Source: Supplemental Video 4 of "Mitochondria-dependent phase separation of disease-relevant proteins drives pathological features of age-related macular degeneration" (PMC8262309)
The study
The authors use primary porcine retinal pigment epithelium (RPE) cultures to ask how human apolipoprotein E variants (ApoE2, ApoE3, ApoE4) affect cell functions, including autophagy, with or without A2E, a lipofuscin bisretinoid (vitamin A metabolite).

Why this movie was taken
It is one of eight matched live recordings (mock, ApoE2, ApoE3, ApoE4; each with or without A2E). Here the cells express mCherry-ApoE2 and were treated with A2E (10 µM for 6 h, then a 48 h chase). Green is GFP-LC3, which labels autophagosomes; no mCherry channel is visible in the frames seen. Spinning disk microscopy, single panel. The first frame shows fluorescence only; the last also has computer-drawn green spheres (detected spots) and track lines coloured by time, from violet (early) to red (late). The printed clock reads 0:00:00.000 at first and 0:06:10.685 at last; whether it restarts when the overlay appears is not known. Scale bar 7 µm.

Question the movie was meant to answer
How many LC3-labelled structures are present, and how do they move (speed, track length, displacement) under this condition?

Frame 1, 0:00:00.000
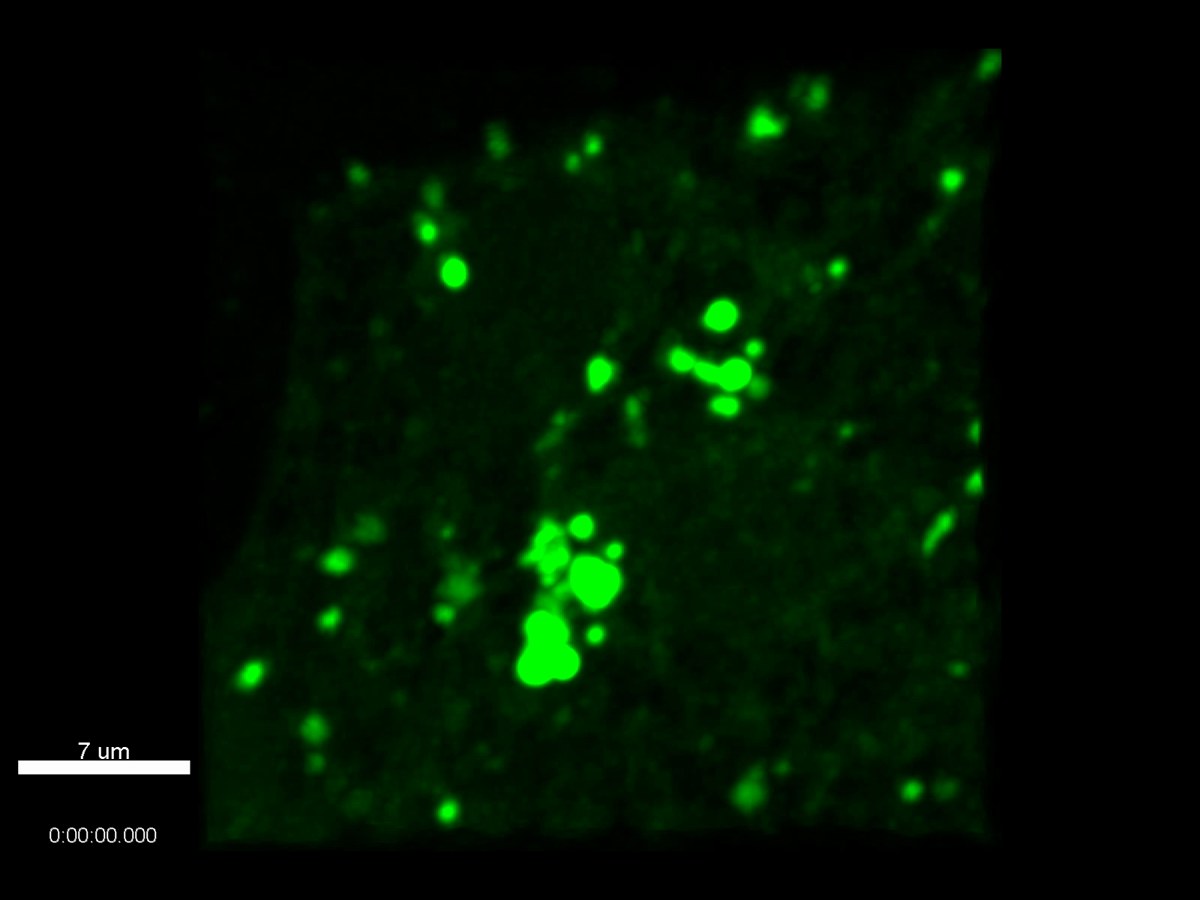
An RPE cell must digest its own worn organelles as well as photoreceptor debris, and autophagy does part of that work. LC3 is lipidated onto forming autophagosomes, which motors carry along microtubules until they fuse with lysosomes. In earlier RPE work, A2E built up in lysosomes, trapped cholesterol there and, through ceramide and acetylated microtubules, hampered autophagosome traffic. ApoE carries lipid, so the experiment asks how many autophagosomes an ApoE2-expressing cell holds after A2E, and how freely they move.

GFP-LC3 in this cell is already concentrated on several dozen structures above a faint, probably cytosolic, pool. Most are separate puncta of about 1 µm or less, scattered out to the cell margins, a size that fits autophagosomes. The brightest bodies gather in two interior clusters, where some reach about 2 µm or touch their neighbours. These may be autophagosomes collecting or fusing near lysosomes, but LC3 aggregates, LC3-coated single-membrane compartments or A2E autofluorescence could look similar, and saturation exaggerates their size. Because acid quenches GFP, bright bodies are more likely to be unacidified than mature autolysosomes. One frame cannot separate brisk formation from slow clearance, nor show which structures move.

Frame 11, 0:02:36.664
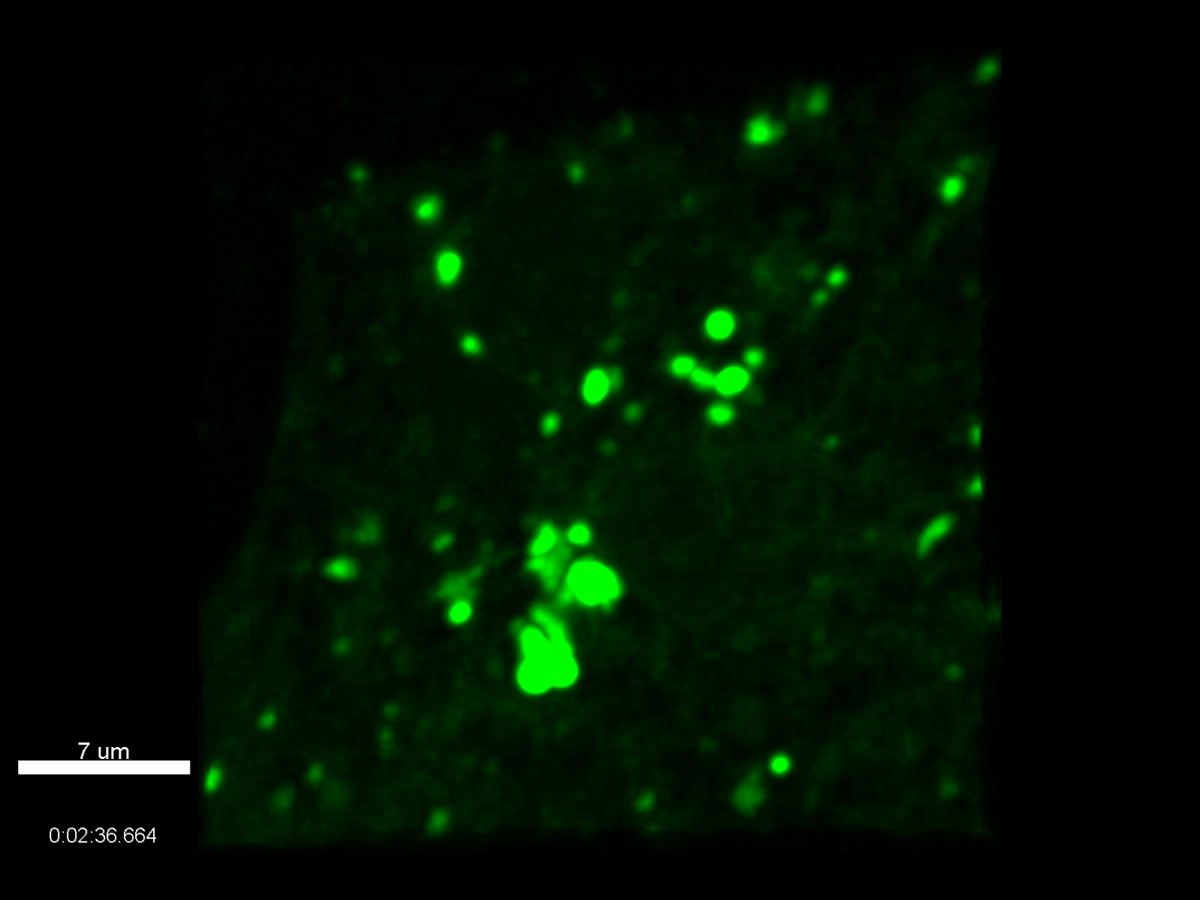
The cell moves a few LC3 vesicles, probably by motors along microtubules, while the large bodies in both interior clusters keep their places. At the upper left margin a double punctum separates by 1:34 and one half travels inward. It touches a resident body about 1.2 µm long at 2:05. That body is about a third larger at 2:21, then back to its former size by 2:37, when a punctum lies free on its inner side. One vesicle pausing there and moving on fits best, though brief fusion and re-budding could look the same. Beside this body two other puncta become one brighter body by 1:34, perhaps by fusion.

Near the lower left a bright vesicle seems to cover about 6 µm between 16 and 31 s, at least 0.4 µm/s. At 47 s it is a row of four puncta about 1 µm apart, most likely one vesicle caught at successive depths of a z-stack, and by 1:03 it is gone. Traffic therefore persists after A2E.

A bright 1 µm body appears left of the larger cluster within 16 s at 1:18; arrival or refocusing is likelier than LC3 recruitment at that speed. Two small satellites of this cluster disappear and one large body develops a cleft, which suggests packed, partly separate compartments.

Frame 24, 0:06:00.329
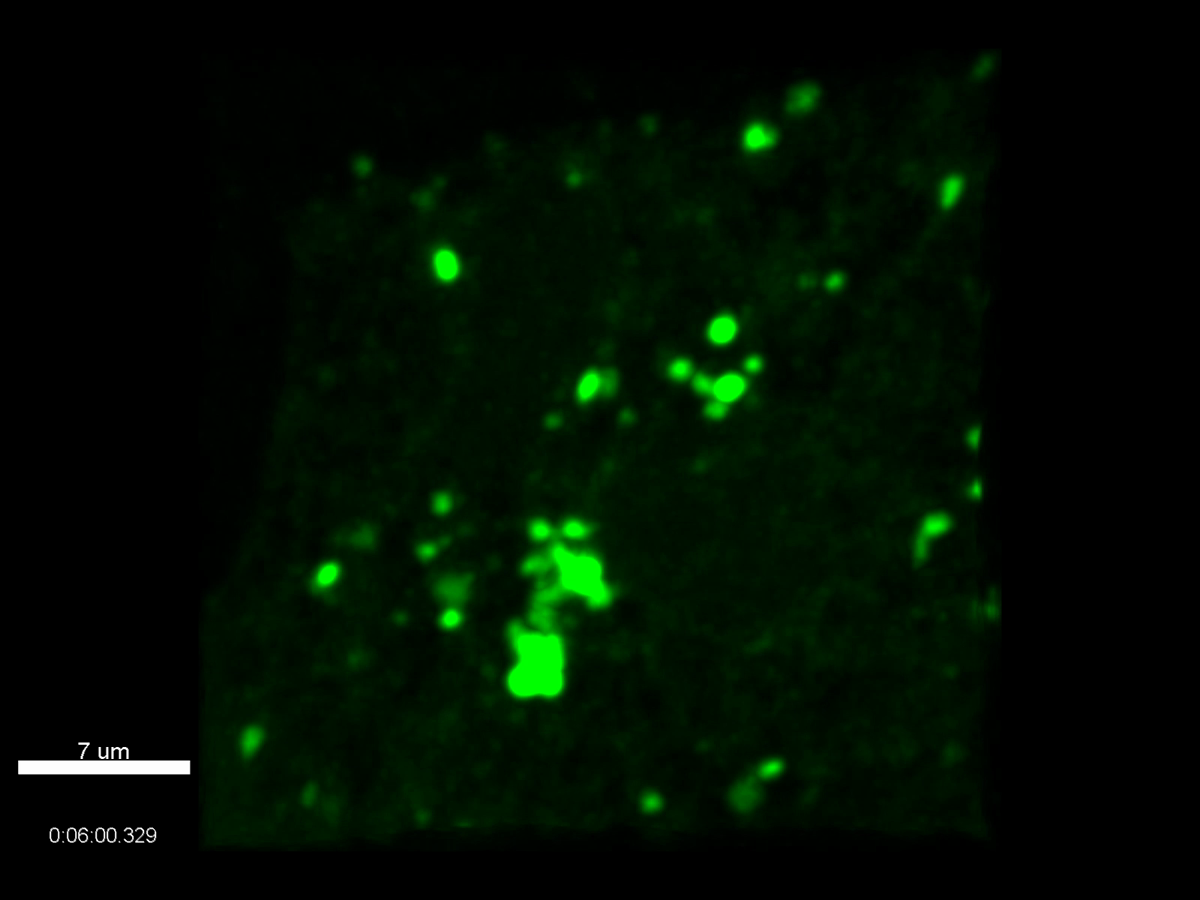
The cell carries the vesicle that left the upper left body farther inward. Between 2:37 and 2:52 it covers about 4.3 µm, nearly 0.3 µm/s, which fits a motor-driven run, and it comes to rest against an interior punctum. It stays there until 3:24, shifting round its neighbour, and is gone by 3:39. Fusion, acid quenching or defocus could explain that. It had not simply moved to a new punctum about 4 µm away, because both are present at 3:24.

The merged body near the upper left margin fades almost in place from about 3:40 and is nearly lost by 6:00, while its close neighbour stays saturated. The whole cell loses about 30% of its fluorescence, so bleaching contributes, but this body loses far more. Acid quenching after meeting a lysosome would fit; LC3 removal and defocus are alternatives.

At the right, an LC3 body reaches about 1.6 µm inward from the image border between 3:39 and 4:42 and draws back by 5:28.

The larger cluster stays put but reshapes: its upper body turns from round to elongated, the cleft closes, and a punctum beside its base brightens. Repacking of crowded compartments fits; fusion is unproven.

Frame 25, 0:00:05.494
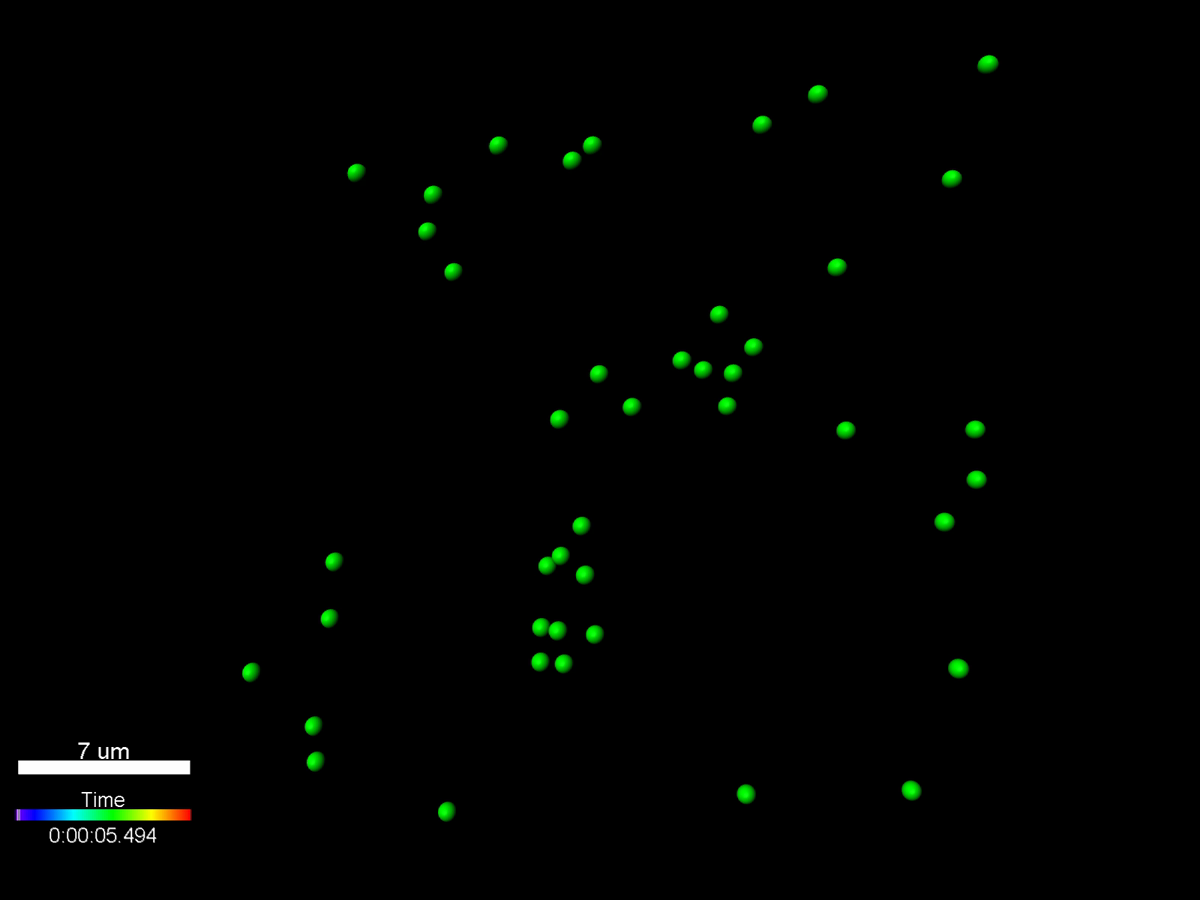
The cell has not suddenly lost its LC3 membranes. The clock has restarted, so these spots mark structures detected at 5 s in what is probably a replay of the same recording. About 43 are counted, spread from clusters to margins, so many LC3 structures coexist after A2E. Uniform spheres carry no information on size or LC3 load.

Compared with 6:00, the smaller cluster keeps all six members in nearly the same arrangement. Most are displaced together by about 0.5 µm, suggesting shared drift or cytoplasmic movement that could inflate track lengths. Tethering or stalled transport could hold them. Elsewhere the population turns over: several spots near the left and lower right margins have no close counterpart at 6:00, while puncta left of the larger cluster at 6:00 have no spots there now. Travel, maturation, focus changes or missed detection could explain this.

Nine spots in the larger cluster fit the packed-compartment reading, although software can split one saturated body.

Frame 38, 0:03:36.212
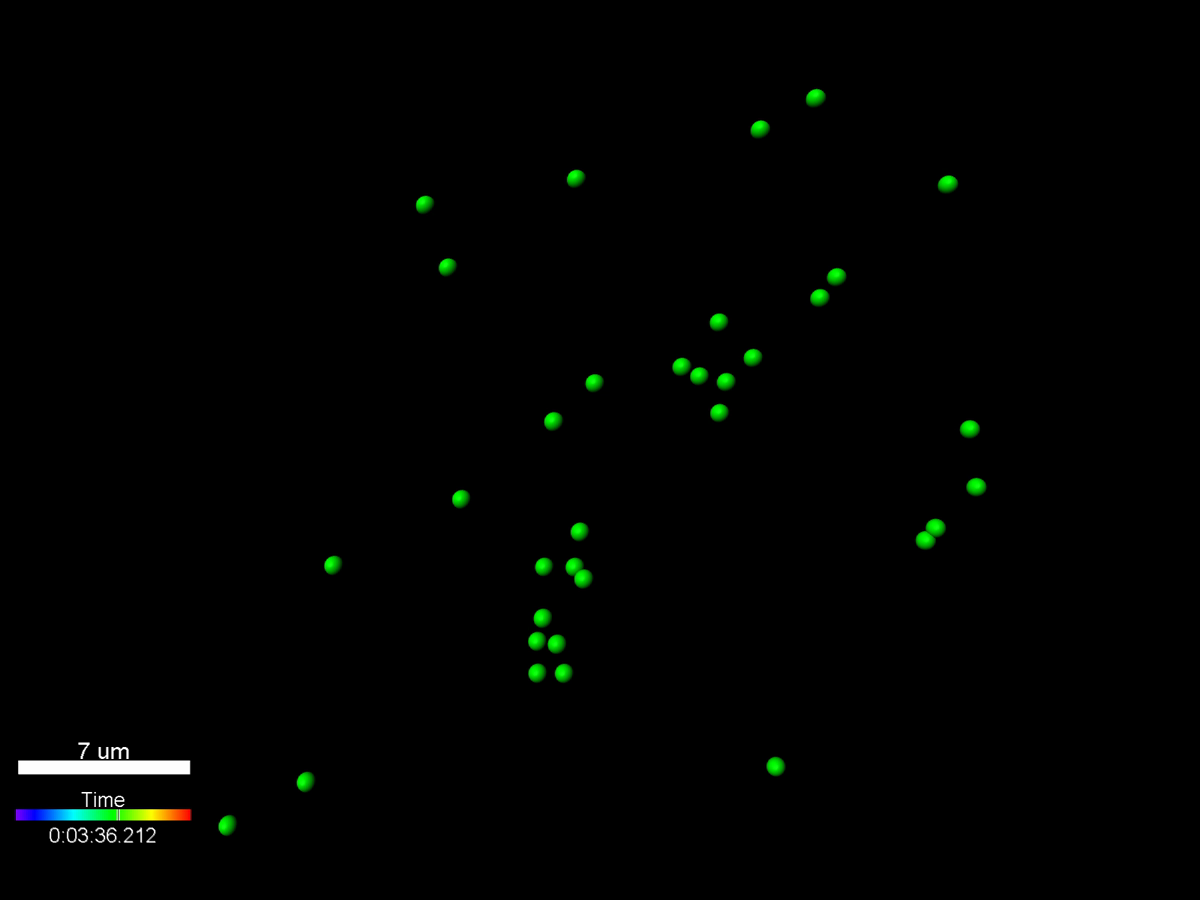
The cell moves one LC3 vesicle inward in two legs while its clusters stay anchored. A spot separates from a resident at the upper margin by 1:43, lies 3 µm along by 1:59, and by 2:15 only the resident body at the end of that path is marked. By 2:48 a spot has arrived beside an interior punctum almost 7 µm deeper; it stays until 3:20 and is gone by 3:36. This repeats the fluorescence sequence at nearly the same clock times, supporting a replay. The punctum seen free between the two places in fluorescence carries no spot here, so detection breaks one probable journey into pieces.

Another spot appears about 4 µm from the docked one at 3:20, while the docked one is still present. It is therefore a separate LC3 structure rather than the vesicle's next stop, and it drifts about 1 µm farther off by 3:36.

At the lower left two puncta stay within about 0.7–1 µm of each other from 0:22 to 1:10, then are 1.4 µm apart by 1:26.

The smaller cluster keeps its six-member layout with a shared shift under 0.5 µm. The larger one rearranges internally while its base pair holds.

Spots fall from 43 to 34, notably near the lower border after 2:31. Bleaching, focus or exit from the field could produce this as well as maturation, so it is not proof of clearance.

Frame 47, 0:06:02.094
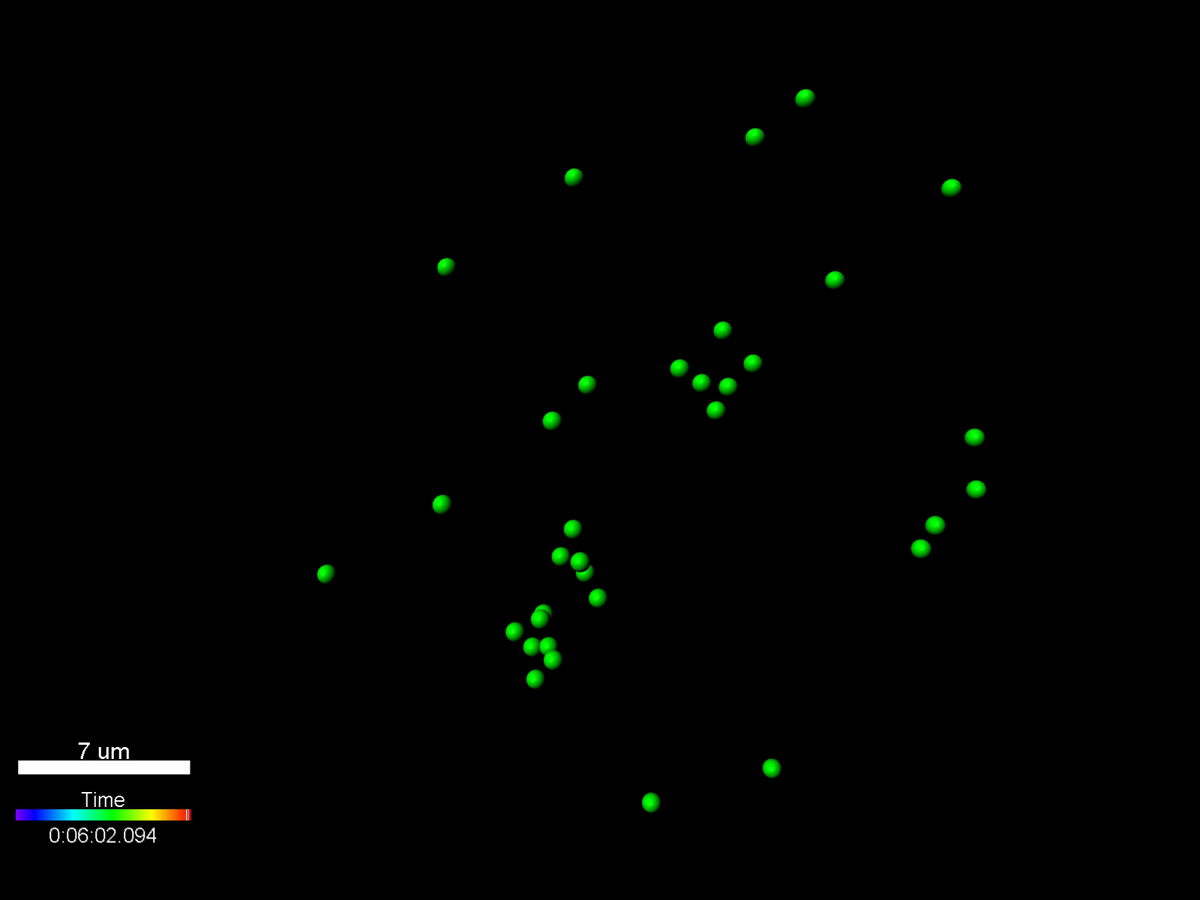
The cell keeps its LC3 membranes concentrated in two interior hubs while its peripheral population thins. The total stays at 34 spots, but the larger cluster rises from nine to twelve. One addition, a satellite beside its lower body, matches the slowly brightening punctum seen earlier. Delivery or LC3 recruitment could add members, although splitting of saturated bodies could too. The base pair holds until 5:29, then loses its symmetry, so even anchored compartments are repacking. The smaller cluster keeps its six-member layout, consistent with tethering or stalled transport.

A marginal pair has lost one member by 4:08, and it stays unmarked. The merged body near the upper left margin loses its spot between 5:13 and 5:30, when its fluorescence was already fading. Acid quenching, LC3 removal, defocus or dimming through bleaching could each cause these losses. Another marginal spot missing at 4:24 is back in place by 4:57, so brief losses need not be turnover.

The separate punctum left of the larger cluster loses its spot by 3:52 and is marked again within 1 µm from 5:13. In the fluorescence, a dim punctum stays there throughout and brightens late, so this is a nearly stationary LC3 structure crossing the detection threshold.

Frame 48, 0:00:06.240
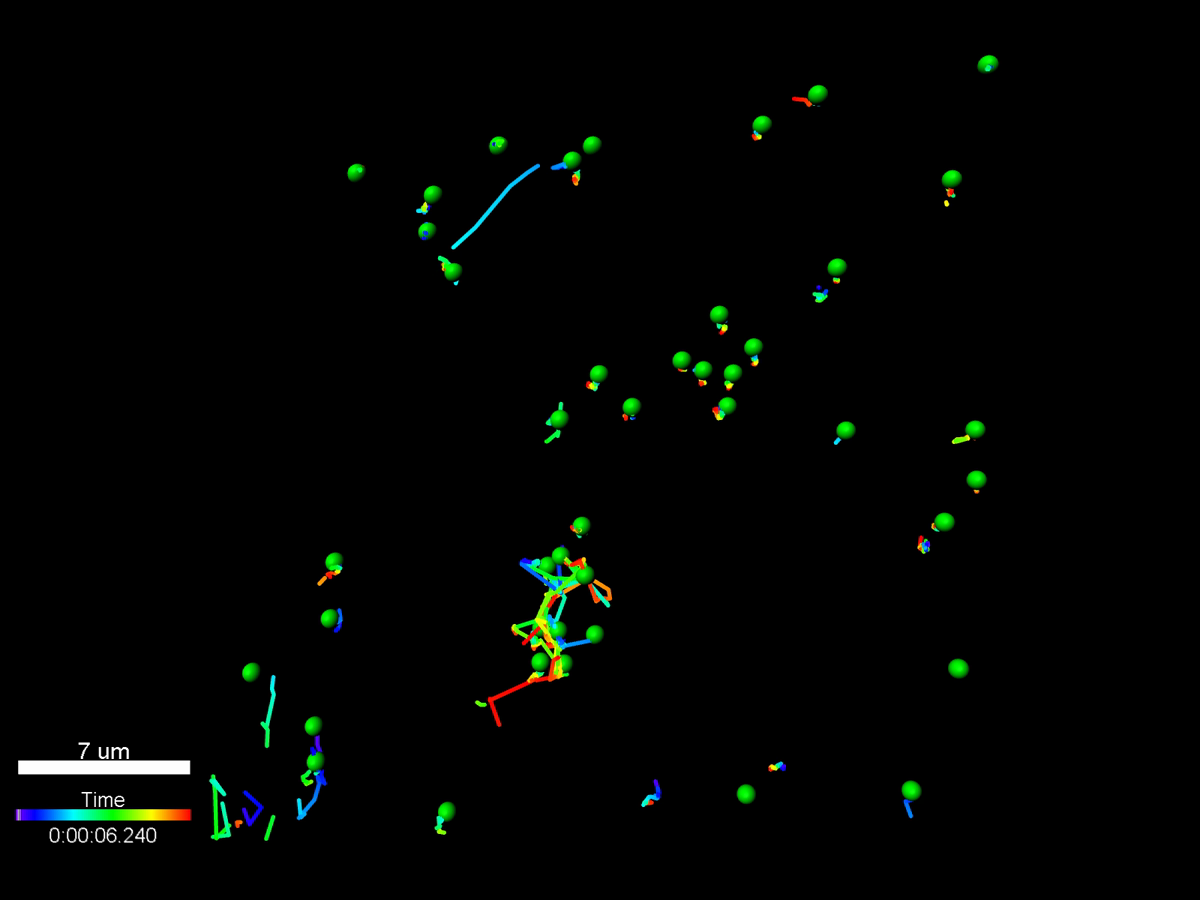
The cell confines most LC3 structures and carries only a few over distance. The clock has restarted and whole-recording tracks are now drawn, so this is a summary, not new motion. The smaller cluster's six tracks are short and run mostly the same way, supporting tethering plus shared drift of about 0.5 µm. Near the upper left margin, one gently curved, roughly 5 µm track of almost one time colour records a brief run inward, probably motor-driven along a microtubule, around the first third. Several other 1–3 µm tracks lie at the lower left, mostly early to mid-recording, matching the later loss of spots there.

The larger cluster's zigzags could be genuine jostling, but tracking swaps between crowded bodies are likelier and would inflate speed and length. A late track leaving its base may be an exit or another mislink.

The curved track ends beside the upper left resident body. The vesicle's onward leg, visible in fluorescence, has no continuous track, only a short mid-recording one where it came to rest. Linking therefore splits a probable journey of roughly 12 µm, and the tracks understate the cell's longest transport.

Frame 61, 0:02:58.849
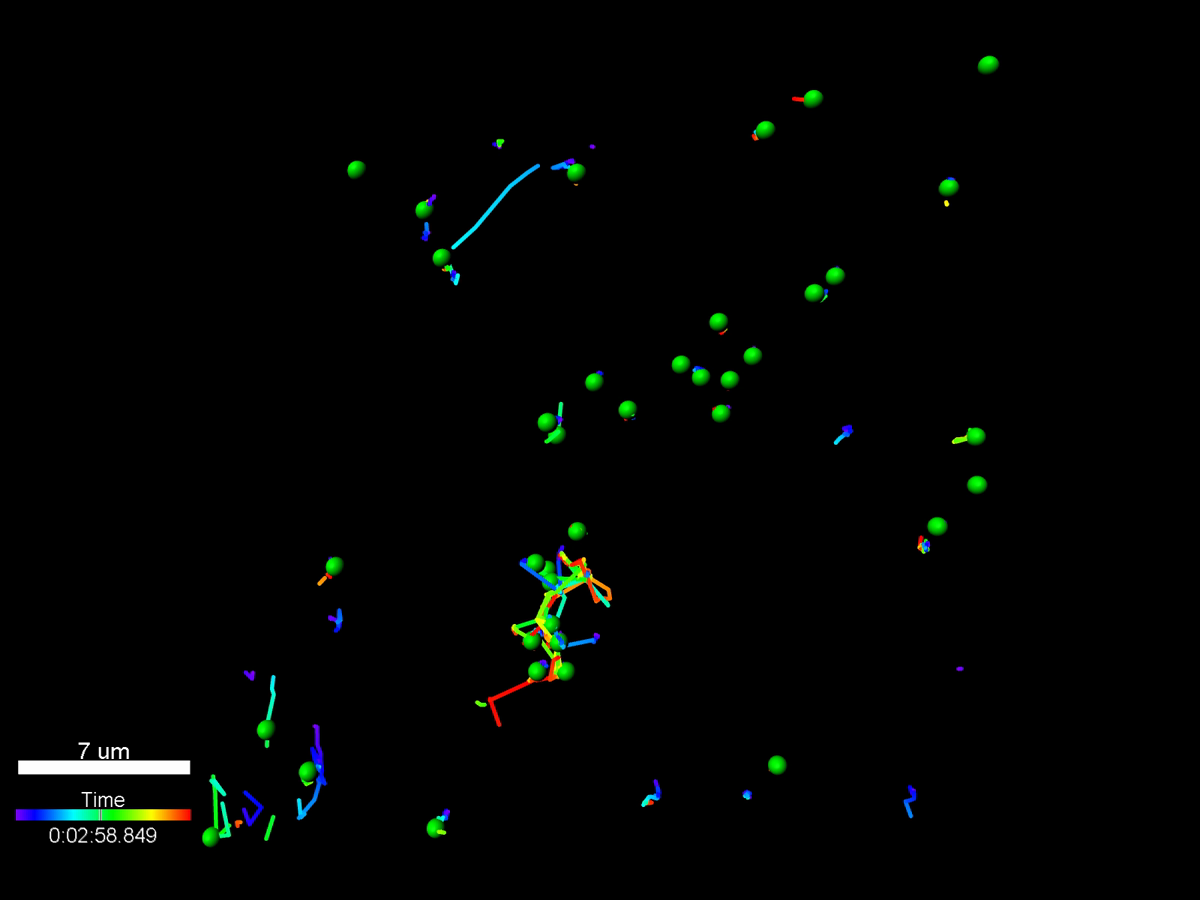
The cell carries one LC3 vesicle inward near the upper left margin while both clusters stay in place. A spot sits near the outer end of the curved track at 1:39 and another at its inner end by 2:05, so it covered over 4 µm at 0.16 µm/s or more, with its fastest stretch near 0.3 µm/s. That fits motor transport along a microtubule. It stops about 1.5 µm from a resident body, and by 2:19 one spot remains. In the fluorescence the resident was enlarged at this time and a punctum then left its inner side, so this is the first leg of the two-leg journey, with the vesicle hidden against the body rather than lost.

At the lower left border, another vesicle probably travels about 2.4 µm between 2:32 and 2:58.

The smaller cluster shifts together by only 0.3 µm, supporting tethering plus drift.

Several marginal structures lose their spots, and their tracks carry only early colours, so these losses outlast flicker. Others appear, leaving a modest net fall, from about 42 to 38 spots. Maturation may contribute, but the cell also dims steadily, so bleaching below detection could do the same and clearance remains unproven.

